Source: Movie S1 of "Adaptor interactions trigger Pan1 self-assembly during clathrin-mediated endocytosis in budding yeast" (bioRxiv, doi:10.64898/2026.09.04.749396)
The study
Pan1 is an essential scaffold protein of clathrin-mediated endocytosis in Saccharomyces cerevisiae. At its normal level it appears as small puncta at the plasma membrane that last tens of seconds. The authors change the amount of Pan1, delete parts of it or mutate its binding partners, and test how it is organised in living cells.

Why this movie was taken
It is part of the basic description of cells that make too much Pan1. The normal PAN1 promoter is replaced by the strong TEF promoter, and Pan1 carries the green fluorescent tag yEGFP. Single panel, one channel shown in greyscale: white is Pan1. Live cells, probably at 24 °C and by spinning-disk confocal as for the related figure, though this is not stated for the movie. The movie is described as one hour long and has 61 frames, so probably about 1 min apart; no clock is printed. The white bar at lower right is a scale bar of unstated length.

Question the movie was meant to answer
Where is Pan1 in overexpressing cells, and how does its distribution behave over an hour?

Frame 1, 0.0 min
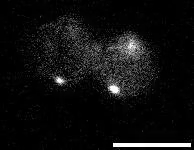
Pan1 is a scaffold of the yeast endocytic coat. In other work, its EH domains bind adaptor proteins at the plasma membrane, it works in a complex with End3 and Sla1, and it helps switch on Arp2/3 so that actin can pull the membrane inward. Ark1/Prk1 kinases then phosphorylate it and the coat comes apart, so a normal cell carries many small cortical patches that keep turning over. Here the TEF promoter drives excess Pan1-yEGFP, which tests where the surplus goes and whether it still exchanges and disassembles.

At the start, Pan1 is split very unevenly in two touching cells. Each has one intense body at its edge, far brighter than the dilute Pan1 filling the cytoplasm, and no field of small cortical puncta stands out. The body in the right-hand cell is larger and brighter. That cell also has a softer concentration near its opposite side, probably a second assembly out of focus, though Pan1 enriched in a small bud could look similar.

Surplus Pan1 has therefore probably gathered into a few large assemblies beside the membrane. One frame cannot separate a dynamic condensate from a solid aggregate or a cluster of endocytic sites; persistence, movement, fusion and exchange with the dilute pool would help.

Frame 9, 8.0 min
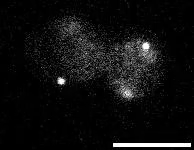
Pan1 assemblies in the right-hand cell disperse and form at another site within minutes, so the surplus is not locked in one permanent aggregate. The body at the lower edge grows until about 4 min, as the opposite haze fades. It then shrinks from 5 min, while Pan1 haze in that half of the cell nearly doubles by 6 min, and only a soft cloud remains by 8 min. Meanwhile a small new body appears near the opposite edge at 5 min and becomes compact and bright.

This reciprocal timing suggests that released Pan1 feeds the new site through the dilute pool, perhaps with Ark1/Prk1 phosphorylation promoting disassembly, though neither is measured here. The cloud need not be dissolved Pan1: small clusters, or an assembly above or below focus, could look the same, but defocus of one body would not explain the new one opposite. The soft concentration at 0 min fades within about two minutes, so it was not a bud; it was a dispersing assembly or one leaving focus.

The left cell's body stays in place, dimming around 5 min and recovering, which could be partial exchange or a focus change.

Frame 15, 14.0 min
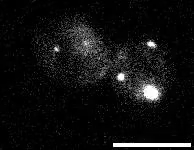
Surplus Pan1 keeps redistributing, and both cells now show assemblies being lost and new ones forming. In the right-hand cell, two compact bodies condense by 10 min, at and beside the soft cloud, so locally dispersed Pan1 can probably be reused. Both are bright at 11 min, but then the inner one shrinks, with haze around it, while its neighbour becomes the cell's largest body. The inner body fades in place, beside a neighbour that stays sharp, which suggests transfer through the dilute pool, by ripening or kinase-driven disassembly, rather than whole-body fusion; contact between frames cannot be excluded.

The body on the opposite side enlarges until about 10 min, then shrinks. At 14 min another body appears near the cell-cell junction, probably newly formed, although rapid movement of the fading remnant is possible.

The left cell's formerly stable body dwindles and is gone by 13 min, as a faint new spot appears elsewhere and sharpens. Its earlier persistence was therefore temporary, and general bleaching cannot explain such opposite changes.

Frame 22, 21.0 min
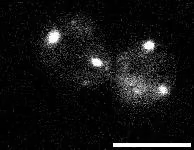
The surplus Pan1 keeps cycling between compact assemblies and diffuse clouds, on different schedules in the two cells. In the right-hand cell, the body near the junction is seen only at 14 min and is gone by 15 min, so it lasts less than two minutes. The large lower body holds until 16 min, then shrinks to a remnant by 20 min as Pan1 haze builds up nearby; at 18 min part of it forms a bright patch in the cell's middle, which fades by 19 min without becoming a sharp body. The opposite body again enlarges, mainly by 20–21 min, consistent with exchange through a shared pool.

In the left cell, the faint spot dims while a large body appears well inside the outline at 16 min and is gone at 17 min, when a broad cloud lies nearer the cell's upper edge. The body may have condensed and dispersed within two minutes, or drifted through focus from the upper or lower membrane. A body at the outer edge appears at 18 min and grows steadily through 21 min, when another appears near the junction as the haze thins. That gradual growth better supports recruitment of dispersed Pan1.

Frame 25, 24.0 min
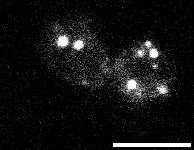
Pan1 assemblies now appear to move and break up as well as grow and dissolve. In the left cell, the junction body enlarges at 22 min. By 23 min that site is empty, and a compact body lies beside the larger outer one, which has also shifted inward. Whole-body movement is the simplest reading, though loss and rapid re-formation would look similar at this sampling. The two stay separate at 24 min while the larger shrinks, so closeness alone does not make them fuse quickly.

In the right-hand cell, the upper body grows until 23 min as the lower remnant blurs into haze, again consistent with a shared pool. Within the next minute, a cluster of one bright and several smaller bodies replaces it. At the same time a bright body condenses in the thinning lower haze, and the remnant sharpens. The cluster probably reflects fragmentation, or partial dissolution with several new nucleation sites; a focus shift could sharpen the spots but hardly split one body into several.

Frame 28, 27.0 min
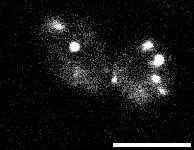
The surplus Pan1 coarsens into fewer bodies in places while dissolving and condensing elsewhere. In the right-hand cell, the upper cluster resolves into two larger bodies by 25 min. The largest now occupies the site of the tiniest spot, so the main body probably moved there and absorbed it, although rapid regrowth there, with loss of the old body, would look the same. The two then stay separate. The bright lower body is lost between 25 and 26 min, leaving broad haze, which again fits dissolution into the dilute pool. Small bodies appear at the junction at 26 min and above the shrinking lower remnant at 27 min, probably drawing on that pool.

In the left cell, two neighbours become one softer body between their former positions at 25 min. This allows fusion after all, but the survivor is not visibly larger, so loss of one and movement of the other is equally possible. It sharpens by 27 min as an outer-edge patch brightens, showing that growth sites coexist within one cell.

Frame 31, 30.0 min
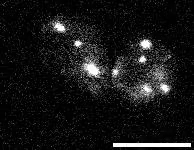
The left cell takes the Pan1 of its inner body through a dissolve-and-recondense cycle in about three minutes. That body loosens at 28 min, and by 29 min Pan1 fills much of the interior as haze, while the outer-edge patch stays bright, so the release is partial. By 30 min a large body has appeared toward the junction as the haze thins, while a small one sharpens near the old site and the outer-edge patch compacts. Fast condensation from the released material fits well; an assembly coming into focus could also sharpen the haze, but would not by itself explain both new bodies.

In the right-hand cell, two neighbours give way at 28 min to a single body midway between them. It is smaller than the larger of the two had been, while the upper body nearly doubles, so Pan1 probably passed to the upper body instead of simply fusing at the midpoint. The midway body then disperses into haze by 30 min, and the upper body shrinks back at 29 min. Meanwhile the lower haze condenses, the edge remnant re-forms, and a small body appears inside the upper one. That upper body is elongated at 29 min and rounder at 30 min, as a fluid assembly might be, though two unresolved bodies could look similar.

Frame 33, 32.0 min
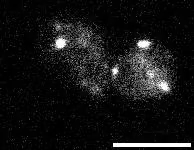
The left cell concentrates its compact Pan1 into one dominant body while its largest assembly disappears. The large body toward the junction is gone by 31 min, leaving a soft cloud nearer the cell's outer end that spreads and thins by 32 min. Meanwhile the small inner body shifts outward in two steps, and the elongated outer patch becomes a compact body beside a faint remnant. By 32 min a single rounder, brighter body remains, suggesting fusion, fed perhaps by released Pan1; loss of one and growth of the other is also possible.

In the right-hand cell, the small inner and lower bodies soften into haze, while the upper, lower-edge and junction bodies persist, so assemblies differ in stability. The upper body elongates again, consistent with deformability.

Such local clouds need not be dissolved Pan1. In other work, even one of the slowest endocytic proteins in yeast cytoplasm, Ede1, diffuses at about 0.6 µm²/s (PMC4299599), fast enough to cross a cell in roughly ten seconds. Clouds that last a minute or more may therefore be small clusters or out-of-focus bodies.

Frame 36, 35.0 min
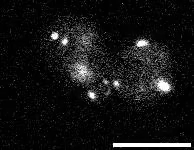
The left cell breaks up its concentrated Pan1 while the right-hand cell gathers more into one body, so redistribution runs in opposite directions at once. In the left cell, the dominant body softens and stretches toward the faint outer remnant at 33 min. By 34 min three bodies occupy that end, suggesting fission or partial dissolution with new nucleation. By 35 min only two small ones are left, so the consolidation at 32 min was brief. Small bodies also appear at the lower edge and near the junction by 34 min; the first persists, while the second dims to a trace by 35 min, when a faint arc of Pan1 lies beside it. A round cloud brightens inside the cell. That cloud could be released Pan1 clusters or a large assembly above or below focus.

In the right-hand cell, haze gathers beside the lower-edge body at 33 min, then thins as that body enlarges by about half through 35 min, consistent with local recruitment or coalescence. The upper body changes little, which argues against focus drift alone. The junction body dims at 33 min; a bright one lies farther along the junction at 34 min, through movement or loss and re-formation.

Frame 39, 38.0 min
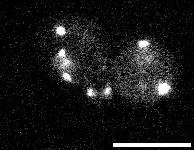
The left cell turns its diffuse Pan1 cloud into compact bodies within a minute, then redistributes them toward its edge. At 36 min a large, bright body occupies the cloud's site with a smaller one beside it, while the two outer bodies give way to one soft one. Rapid condensation fits, but one assembly moving into focus along the membrane would look similar; the sharp neighbours rule out only whole-field drift. By 37 min the large body is nearer the edge and the smaller one has faded to a trace. By 38 min the edge body is smaller and stretched, a cloud and a small body lie beside it, and a bright body appears at the outer end, probably by partial dissolution and regrowth, or by movement.

Near the junction, the spots on either side of the contact give way to one bright body between them at 36 min. It pairs with the persistent lower-edge body, and faint Pan1 links the two by 38 min. They may mark a small bud, where endocytosis normally concentrates, but no cell outline confirms this.

The right cell's upper body holds steady and its lower-edge body enlarges slightly, with only a faint spot between them at 37 min and thin haze at 38 min, so turnover remains cell-specific.

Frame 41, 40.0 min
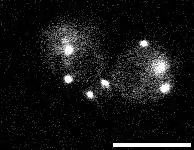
The right-hand cell now shifts Pan1 away from its two long-lived edge bodies. A cloud between them brightens and tightens through 40 min while both bodies shrink, the lower more clearly, so the new site probably draws on Pan1 they release through a shared pool. Its blurred border suggests loose packing or an assembly above or below focus. The edge bodies stay sharp, so their loss is not simple defocus, and their long stability did not mean they were locked solid.

In the left cell, the outer-end body enlarges and stretches inward at 39 min as the neighbouring cloud disappears, consistent with local recruitment. Within the next minute it is lost, leaving broad haze and a faint remnant, while the compact body beside it persists. This could be selective disassembly, triggered body by body and perhaps by local phosphorylation, but that one body may instead have moved above or below focus.

The two bodies near the junction sharpen and separate slightly as the Pan1 between them thins, which gives the bud idea no added support.

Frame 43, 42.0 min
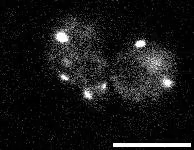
The left cell gathers its Pan1 into one larger body, with the best sign of fusion so far. By 41 min a compact body is back in the outer haze, near the body that survived, either re-formed or returned to focus. A minute later one bright body lies roughly between them, displaced toward the cell edge and visibly larger than either. Fusion fits well, although transfer from one body to the other between frames remains possible.

At the junction, the more distant of the two small bodies loosens into a rounded cloud at 41 min and is compact again by 42 min, while its neighbour fades. The released Pan1 stays in a small patch around the pair, outside the main cell haze. This revives the bud idea, since a narrow neck could slow mixing, but no outline confirms it.

In the right-hand cell, the cloud that tightened until 40 min disperses instead of becoming compact, while the upper body enlarges and elongates. The shift away from that edge body has therefore reversed, consistent with exchange in both directions.

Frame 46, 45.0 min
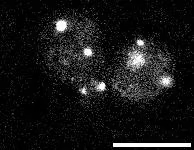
Both cells condense new Pan1 bodies within a minute while others dissolve. In the left cell, two faint clouds brighten at 43 min; by 44 min they have faded and a compact body lies near the one closer to the right-hand cell. It then grows and shifts inward as the lower-edge body dwindles to at most a trace, suggesting transfer through the shared pool. The large body possibly formed by fusion persists, loosening at 44 min and turning compact and round again nearer the cell edge.

The junction pair trades Pan1: the farther body nearly vanishes by 44 min into local haze, then partly recovers, while its neighbour enlarges. A small shared compartment would fit, but a bud remains unproven.

In the right-hand cell, a bright body appears at 43 min beside the dispersed cloud, so that cloud may have condensed late after all. It is gone a minute later. By 45 min a broad cloud gathers near the shrinking upper body as the lower-edge body, enlarged at 44 min, softens, consistent with renewed exchange, though the cloud could be out of focus.

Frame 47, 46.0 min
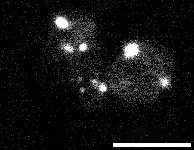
The right-hand cell packs its loose Pan1 cloud into one large, compact body within a minute. The cloud and the small upper body beside it are both gone at 46 min, and a single body, now the largest in the cell, lies close to both former positions, about half a micrometre toward the junction if the scale bar is 5 µm. Condensation of the cloud together with capture of the upper body fits best. An assembly moving into focus could sharpen the cloud, but would not by itself remove the upper body. The lower-edge body shrinks only slightly, so most of the material probably came from nearby.

The left cell also condenses Pan1: a soft new body appears beside the inner one, which has shifted outward, and the interior haze thins. The large outer body stretches, as a deformable assembly might, although an unresolved neighbour could look the same.

Near the junction, the farther body fades again while a small spot sharpens from the haze beside its brighter neighbour, consistent with continued local exchange.

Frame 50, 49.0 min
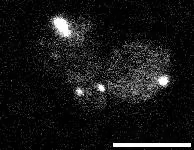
The right-hand cell dissolves its largest Pan1 body within about a minute, giving the clearest sign yet that the surplus can return to a cell-wide pool. The body gains a halo at 47 min, as if loosening, and is gone at 48 min, when haze brightens across the whole cell and becomes unusually even instead of lingering locally, while the cell's total signal hardly changes. By 49 min the haze clears from the upper half but not from the lower half, where it brightens around the enlarging lower-edge body, so that survivor probably recruits released Pan1. Loss of focus alone would not readily explain such even haze or the bodies that stay distinct.

The left cell probably fuses two bodies: the inner one approaches the large outer body over successive frames, lies beside it at 48 min and joins it in one elongated assembly at 49 min. It has not rounded up, so the two may only be touching. The soft neighbour dissolves by 48 min.

Near the junction, the farther body spreads into a cloud and recondenses by 49 min, continuing its local cycle.

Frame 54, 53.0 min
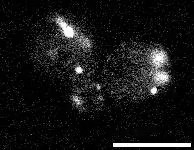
The left cell completes the likely fusion, then redistributes the merged Pan1 along its edge. The elongated assembly is one round body at 50 min, supporting fluid-like fusion, and the cloud beside it condenses by 51 min. A minute later this new body has enlarged while the older one has become a small body and an outer streak, suggesting transfer or fragmentation. By 53 min one bright, tailed body lies between the former pair and a cloud remains inward, so partial re-fusion or dissolution is possible. Separately, a small spot on the side of the cell facing the presumed bud grows steadily from 51 min.

Near the junction, the farther body breaks into small spots, and at 52 min faint Pan1 and spots outline a rounded rim, nearly 2 µm across if the scale bar is 5 µm. This is the best support yet for a small bud with cortical Pan1.

In the right-hand cell, the lower-edge body enlarges as the haze thins, then loosens at 53 min as the upper cloud brightens. A sharp small body beside it argues against whole-field defocus.

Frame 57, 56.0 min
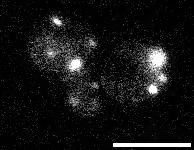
The left cell releases its edge-bound Pan1 and recaptures it at other sites within two minutes. By 54 min the tailed body is gone except for a small compact body at the tail's outer end, and a broad cloud spans the interior. A minute later the cloud has thinned, a bright body lies at the edge facing the right-hand cell, and the spot on the bud-facing side has enlarged. That edge body then dwindles to a faint remnant while the bud-facing body grows again, now the cell's largest. Its stepwise growth since 51 min, while neighbours dissolve, fits recruitment from a shared pool, although the cloud could partly be an out-of-focus assembly.

In the right-hand cell, the upper cloud tightens into a large, bright body as the middle body shrinks and the small one below enlarges, suggesting ripening between neighbours.

The presumed bud forms compact spots on opposite sides at 54 min; by 56 min they have softened and haze fills a rounded outline, strengthening the bud reading and suggesting local release.

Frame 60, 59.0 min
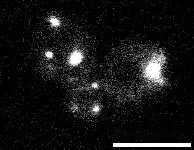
The right-hand cell draws three neighbouring Pan1 bodies into one, probably by fusion in steps. By 57 min its two lower bodies lose their sharp separation and form one elongated, softer assembly, which is rounder by 58 min, while the large upper body persists. At 59 min a very bright body lies between the former positions of the upper and lower assemblies, with haze extending toward both. Merging that is not quite finished explains this best, although dissolution of both with condensation between them remains possible.

In the left cell, the remnant body at the edge facing the right-hand cell is lost by 57 min. The body that grew on the bud-facing side persists, shifts inward and is larger by 59 min. The faint inner remnant sits in a brightening cloud at 58 min, then becomes compact as the haze thins, again fitting local condensation from released Pan1.

In the presumed bud, one spot sharpens at 57 min and then fades as the opposite spot condenses, so exchange continues there on a smaller scale.

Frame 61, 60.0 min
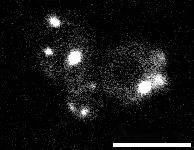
The right-hand cell does not keep its Pan1 in one body: the very bright assembly seen at 59 min is replaced within a minute by a compact body shifted inward along the lower side, a softer one touching it at the cell edge, and a faint cloud at the upper body's old site. Fission, or movement of the main body that left material behind, fits best, though partial dissolution and regrowth would look similar. The stepwise fusion proposed at 59 min was therefore at most transient.

The left cell's three bodies barely change, so turnover is still cell-specific and this is not a whole-field focus shift. In the presumed bud, the spot nearest the junction fades to a trace, while the far spot shifts along the rim and the opposite one stretches along it, consistent with cortical Pan1.

Over the hour, surplus Pan1 stays in a few large, short-lived assemblies that exchange material. This favours a dynamic condensate over a fixed aggregate, but does not prove liquidity.

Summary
Pan1 is an endocytic coat scaffold that binds several partners. In other work, it joins coats that assemble and come apart within tens of seconds, with Ark1/Prk1 kinases promoting disassembly. Here the surplus gathers into large bodies, many near the cell edge, above a dilute cytoplasmic pool. They are roughly 0.4 to over 1 µm wide if the scale bar is 5 µm, as in the study's Movie S3. At 0 min each cell has one compact body; from 24 min several usually coexist. These bodies grow, shrink, probably move, and vanish over minutes, often as others grow. In the right-hand cell the first body disperses by 8 min as another forms opposite. The left cell loosens its inner body into haze and recondenses Pan1 at 28–30 min. The right-hand cell dissolves its largest body at 47–48 min, and haze brightens evenly across it. The left cell's bodies at 48–50 min touch, elongate and round up, probably by fusion. At 60 min a single bright body in the right-hand cell gives way to a touching pair. Some bodies persist for several minutes, so stability varies within one cell.

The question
The movie answers this partly. Pan1 clearly concentrates in large bodies, often cortical, plus a diffuse pool (0, 27, 38 and 60 min), instead of an obvious field of small puncta. Its distribution is clearly not fixed: the layout keeps changing, and the losses at 5–8, 11–14 and 47–48 min argue against permanent aggregates as the main form. Exchange through the pool, fusion and fission are probable, not proven. One-minute sampling cannot track bodies reliably, apparently only one plane is seen, and there is no membrane marker or normal-level control. Bright bodies saturate the display, and both signal and empty background rise during the hour, so how much Pan1 a body holds, or whether the cells gain Pan1, cannot be judged. Two cells also cannot show how typical this is.

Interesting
A probable bud appears to grow below the left cell. Small Pan1 bodies lie there from about 34 min, a rounded outline shows by 52 min, and the compartment reaches about 0.7 µm farther out at 60 than at 48 min (5 µm bar). Surplus Pan1 may still follow polarised endocytosis. Confidence is moderate; image with septin and membrane markers.

Disassembly looks selective: at 11–14 min one body fades in place while its sharp neighbour more than doubles in visible size and signal, and the cells act out of step. Ede1 condensates, which also contain Pan1, can last up to an hour, with actin-binding Abp1 present at apparent fissions (PMC9064294); the Pan1 bodies here seem less stable. Ripening, local phosphorylation or actin might drive this. The selectivity is fairly likely, the cause is a guess. Inhibit analog-sensitive Prk1 in an *ark1Δ* strain, which in cells with normal Pan1 produces Pan1 aggregates on actin (PMC4775215), or add latrunculin A, in fast z-stacks.

Some haze stays local for minutes, although soluble protein should mix within seconds. It may be small clusters, membrane-bound Pan1, out-of-focus bodies, or cytoplasm shaped by the vacuole. Confidence is low; use z-stacks, FRAP and single-particle tracking, with membrane and vacuole markers.

